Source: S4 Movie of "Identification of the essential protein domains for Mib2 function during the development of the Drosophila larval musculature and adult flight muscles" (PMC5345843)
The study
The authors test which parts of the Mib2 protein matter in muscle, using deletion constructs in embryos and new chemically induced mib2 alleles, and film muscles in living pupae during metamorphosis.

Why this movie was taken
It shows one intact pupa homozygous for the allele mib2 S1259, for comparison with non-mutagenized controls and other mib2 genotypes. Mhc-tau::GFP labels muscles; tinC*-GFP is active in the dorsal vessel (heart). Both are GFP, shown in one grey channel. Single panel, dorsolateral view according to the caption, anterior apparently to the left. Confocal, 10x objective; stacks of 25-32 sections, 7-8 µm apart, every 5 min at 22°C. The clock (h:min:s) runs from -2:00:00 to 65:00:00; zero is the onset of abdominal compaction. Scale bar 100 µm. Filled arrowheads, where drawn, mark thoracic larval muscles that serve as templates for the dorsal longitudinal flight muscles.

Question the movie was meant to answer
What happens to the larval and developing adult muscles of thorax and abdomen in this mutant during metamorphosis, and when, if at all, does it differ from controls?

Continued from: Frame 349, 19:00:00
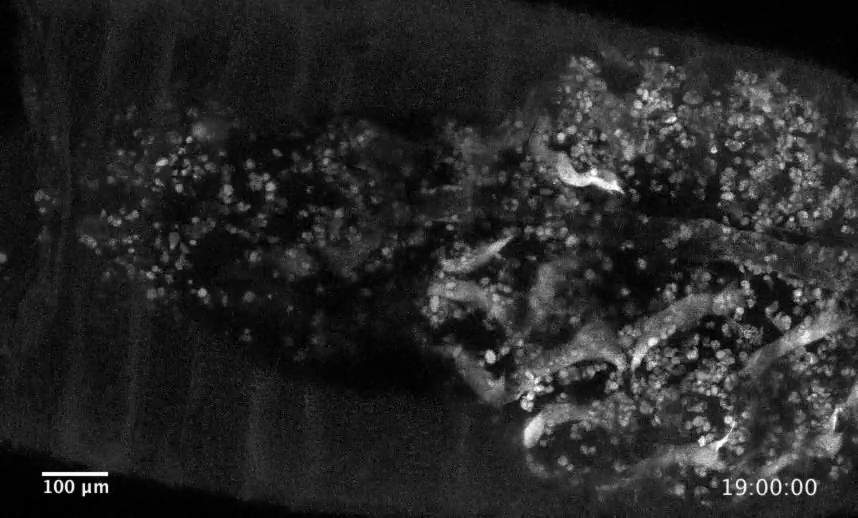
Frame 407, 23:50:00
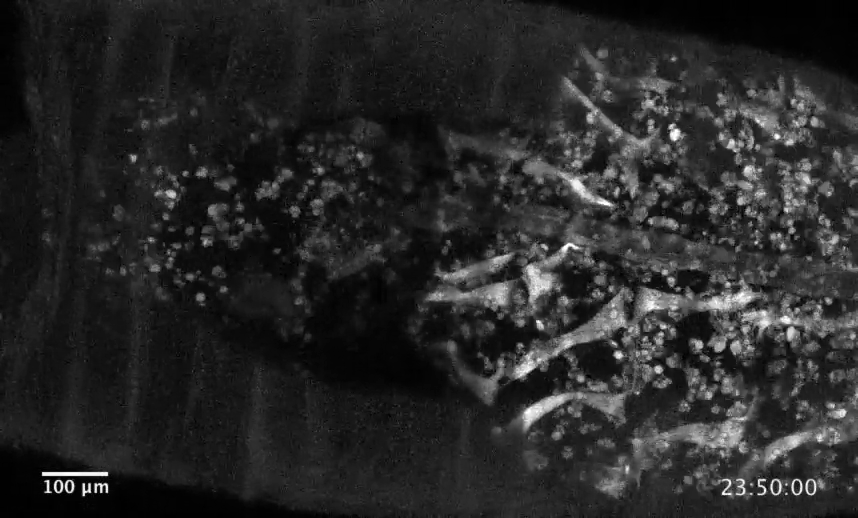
The surviving abdominal oblique muscles now remodel rather than disintegrate. From about 20:40 they sharpen, and by 22:20 several have slimmer middles and flared ends that meet neighbours at distinct borders. Control obliques take the same flared, thin-waisted form by 20-24 h, so this is probably regulated atrophy with attachments retained, although clearing debris adds to the contrast. One muscle beside the heart contracts from a broad, dim band into a compact wedge with a thin, hooked tip, which may be the same remodelling or a change of attachment. The curved spindle on the opposite flank straightens but keeps its pointed end, so I can't tell whether it is anchored. Slender fibres also emerge on that flank, probably survivors uncovered as debris disperses.

The heart becomes a continuous tube along the abdomen, supporting its survival. The rounded remnant of the templates fades, and nothing recognisable replaces it at their site, whereas in controls that site is growing muscle by 22-25 h. Lateral to it, a dim, elongated patch appears from about 22:00. Its position would suit early dorsoventral flight muscle, which forms without a larval template, but I can't resolve fibres.

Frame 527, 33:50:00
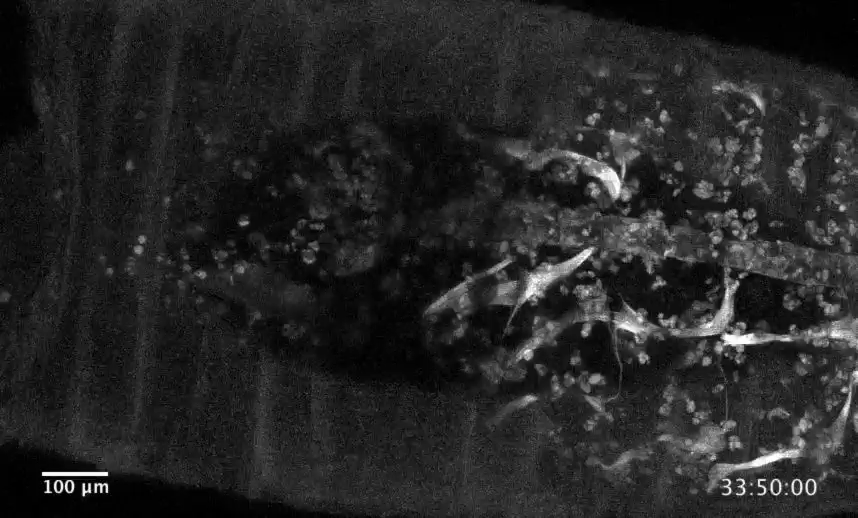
The surviving abdominal oblique muscles keep losing mass while their ends change shape. Along one flank, a muscle's rear end first bends toward the heart around 28:50, then forms a long hook, while its middle thins by 33:50. From about 26:00, fine threads reach away from the heart at two segment borders, eventually to about 100 µm. Control obliques also have curved ends and fine threads running along segment borders, there between neighbouring obliques, so these are probably part of normal remodelling: muscle or microtubule-filled projections, or stretched remnants. The wedge beside the heart lengthens into a tapered spike, so it wasn't simply recoiling, and several lateral survivors fade or fragment.

Globules become sparser, consistent with phagocytic clearance, and the heart persists as a tube. In the thorax, the site of the lost templates holds only fading debris, whereas controls have large dorsal longitudinal muscle there by now. The dim lateral patch persists and becomes longer and better defined, reaching roughly 150 µm, so it is probably growing dorsoventral flight muscle.

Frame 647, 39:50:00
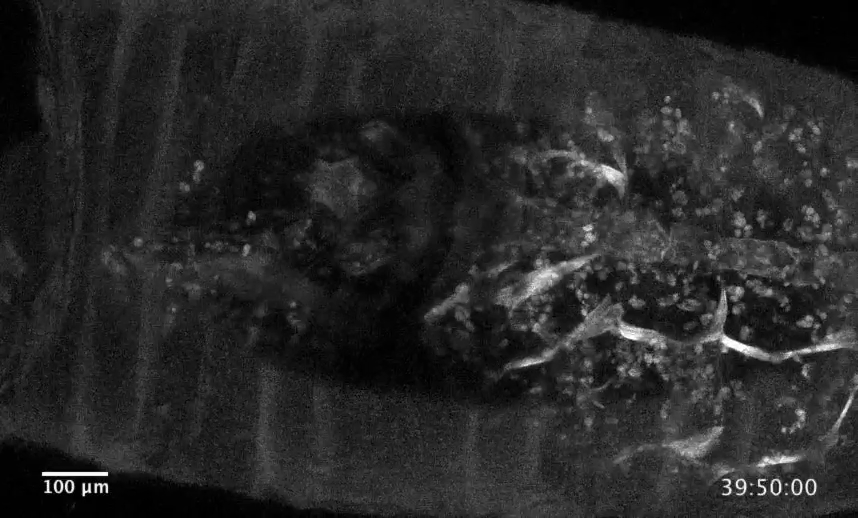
The thorax builds some adult muscle despite losing its templates: the authors' open arrowhead at 35:00 marks dorsoventral flight muscles (DVMs) in the dim, elongated patch lateral to the template site. DVMs normally form by fusion of myoblasts to founder cells, without larval templates (PMC3759402), so this assembly can proceed. The patch brightens but stays dim, and no sharp fibres emerge by 39:50. At the template site itself no dorsal longitudinal muscle is marked or visible, whereas controls have it at 35:00.

Abdominal obliques along one flank reshape without breaking their chain. Between two borders, a ragged muscle becomes a smooth arc by 36:30, while its rear hook shortens to a pointed spike. By 39:50 the muscle ahead reaches that arc as a continuous band with a flared end, so end-to-end contacts are retained. One fine thread is largely gone by 36:30, probably retracted or severed. Beside the heart, the spike loses its side projection, whereas the opposite curved muscle frays and dims toward its front. The labelled heart persists, less distinct anteriorly.

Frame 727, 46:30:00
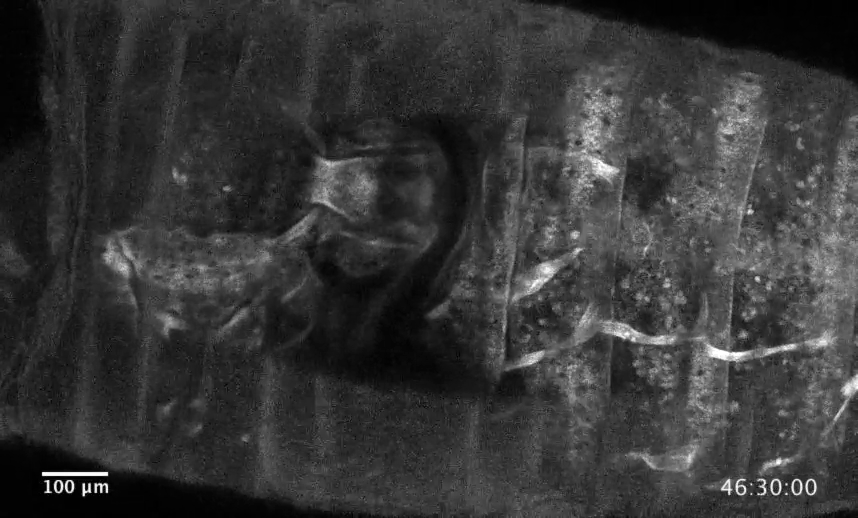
The pupa is now patterning its adult body wall, so development continues despite the muscle losses. Sharp segment borders emerge from 42:00, and from about 43:10 a granular band brightens in front of several of them. The bands cross the muscles and contain small dark dots but no fibres. They are therefore probably maturing tergite epidermis or autofluorescent cuticle, with the dots perhaps marking bristle sites, rather than new dorsal muscle; a control develops the same borders and bands on the same schedule. I see no parallel adult dorsal fibres yet, although these bands could hide them.

In the thorax, a patch with concave edges sharpens gradually, joined by an arm to a dotted strip farther forward. The shared texture suggests epidermis or cuticle here too, at least in part, so this brightening doesn't show that the DVMs are maturing.

The oblique chain stays continuous, supporting retained end-to-end contacts, while its side spike fades. The opposite curved muscle stays bright only near its rear border, its front part a faint arc under the new band, so it is dimming or covered rather than shown to be lost. Globules persist but look smaller, probably debris still being cleared. The new bands obscure the heart by 46:30, so its faintness isn't loss.

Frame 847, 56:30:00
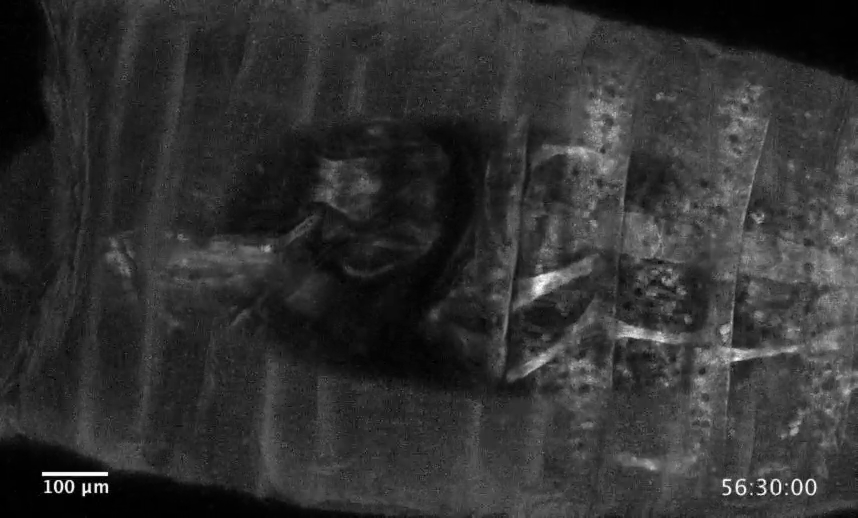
The surviving obliques hold their form for now while debris clears between them, so the abdomen is still remodelling. The front chain muscle straightens by 56:30, while those behind flare at their front borders and dim rearward. Anchorage with continued thinning would explain this, although their end-to-end links are now less evident. The wedge beside the heart becomes a straight bar reaching almost to the next border, so it has probably kept or regained attachment. On the opposite flank, the thin arc of the curved muscle sharpens by about 51:00 as its bright rear end fades, so it still spans most of its segment.

Globules thin out gradually, mostly between about 50:00 and 54:00, consistent with phagocytic clearance, and the heart re-emerges as a broad, sharp-edged tube, confirming its survival. Short lengthwise streaks appear beside it from 53:10, possibly early adult dorsal fibres, but none spans a segment. A control shows similar streaks at about the same time, so this program isn't obviously late.

In the thorax, the dotted strip becomes lengthwise streaks by 56:30, which favours muscle contributing to it. It stays dim, so flight-muscle growth still looks poor beside a control, whose thorax already holds broad blocks of muscle.

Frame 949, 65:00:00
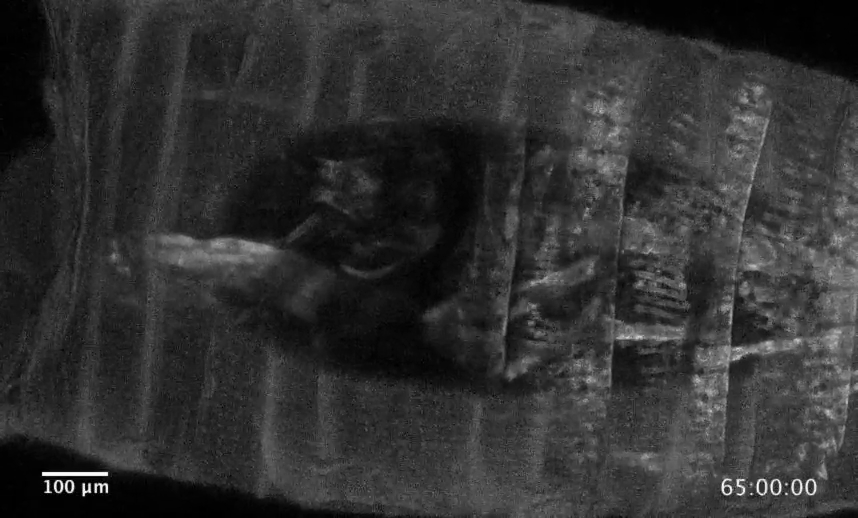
The abdomen is now building adult dorsal muscle. Beside the heart, the short streaks seen at 56:30 organise from about 58:00 and become a row of separate, parallel lengthwise fibres by 60:40, which sharpen through 65:00. Similar finer rows emerge in neighbouring segments and on the opposite flank. Normal adult dorsal fibres form by myoblast fusion without larval templates, so that program can proceed in this mutant, as in a control at the same time. Dark bands hide the rear of some segments, so I can't judge whether the fibres reach both borders.

The larval obliques fare worse. The front chain muscle loses its middle by 59:20, leaving a piece at each end, the opposite thin arc fades by 60:40, and the bar beside the heart dims by 65:00, while one chain muscle stays bright. Internal obliques normally regrow late in metamorphosis (PMC4785973), and in a control they are broad and bright at 65:00. Failed regrowth or late atrophy therefore fits, though deepening could contribute: a control oblique also loses its middle from view for hours and then reappears.

In the thorax, the streaky strip brightens steadily into a compact bundle, fastest after about 62:00. It is probably maturing DVM, but it doesn't restore the lost templates: the broad, striped dorsal longitudinal muscle of a control is absent.

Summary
Metamorphosis replaces most larval muscles with adult muscles built from myoblasts, while some larval fibres persist as flight-muscle templates or remodelled abdominal muscles. At -2:00 this pupa's lateral abdominal muscles span their segments, while medial sheets, probably doomed external obliques, are crumpled or gapped. Two of these sheets come loose between about -1:00 and -0:20. Compaction pulls the abdominal front back about 250-350 µm from 0:00 to 0:10 and ends by about 1:30. Medial muscles fragment by 4:30 and lateral ones by about 10:10, leaving globules that thin out over two days, probably through phagocytosis. The flight-muscle templates survive compaction, show narrower strips around 8:40 and fade, then collapse abruptly between 14:20 and 15:00. Internal obliques persist, thin and reshape, then several fade from about 59:20. The heart survives. A dim patch from about 22:00 is marked as DVMs at 35:00; a thoracic bundle brightens steadily after 57:00, and parallel adult dorsal fibres form beside the heart from about 58:00.

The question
The movie, read beside the two controls, answers most of this. Up to about 13:00 this pupa broadly follows them: medial sheets also crumple and come loose before compaction, the abdomen shifts back in the same ten minutes, lateral muscles break up on schedule, and templates strip and fade by a similar fraction. The first clear difference is template loss at 14:20-15:00, supported by the asterisks at 18:00; controls keep a dim template through 18:00 and build dorsal longitudinal muscle by 35:00. DVMs, adult dorsal fibres and the body wall still form (35:00, 65:00). A second difference may be late: at 65:00 control obliques are broad and bright, while several here have faded. The posterior shift fits normal onset of head eversion (PMC4855724), but the head isn't resolved, so its eversion can't be scored. The gaps in the medial sheets at -2:00 may be more than normal variation, but one animal can't show that or give a frequency.

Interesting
First, the templates shorten from about 250 to 80 µm within forty minutes (14:20-15:00) and round up. That is too fast for reporter fading, so rupture or lost attachment in a degenerating fibre is likely. I am confident of the collapse, less so of its cause. Imaging membranes, tendon cells, integrin and caspase activity from 8 to 16 h, with wild-type Mib2 restored in muscle, would separate these.

Second, the loss comes early. The captions place it at about 28-35 h in S1259/S1456 and S1456 homozygotes. S1259 may be the stronger allele, or background mutations on the mutagenized chromosome may contribute. Filming several S1259 animals over a deficiency, with and without a mib2 rescue construct, would tell.

Third, the obliques' flared ends, hooks and threads (26:00-36:30) also occur in controls, so they are not mutant-specific; their failure to regrow after 59:00 might be. This is tentative, because depth can hide a fibre. Three-dimensional measurements of oblique width from 30 to 90 h in both genotypes would test whether Mib2 is needed for late regrowth.

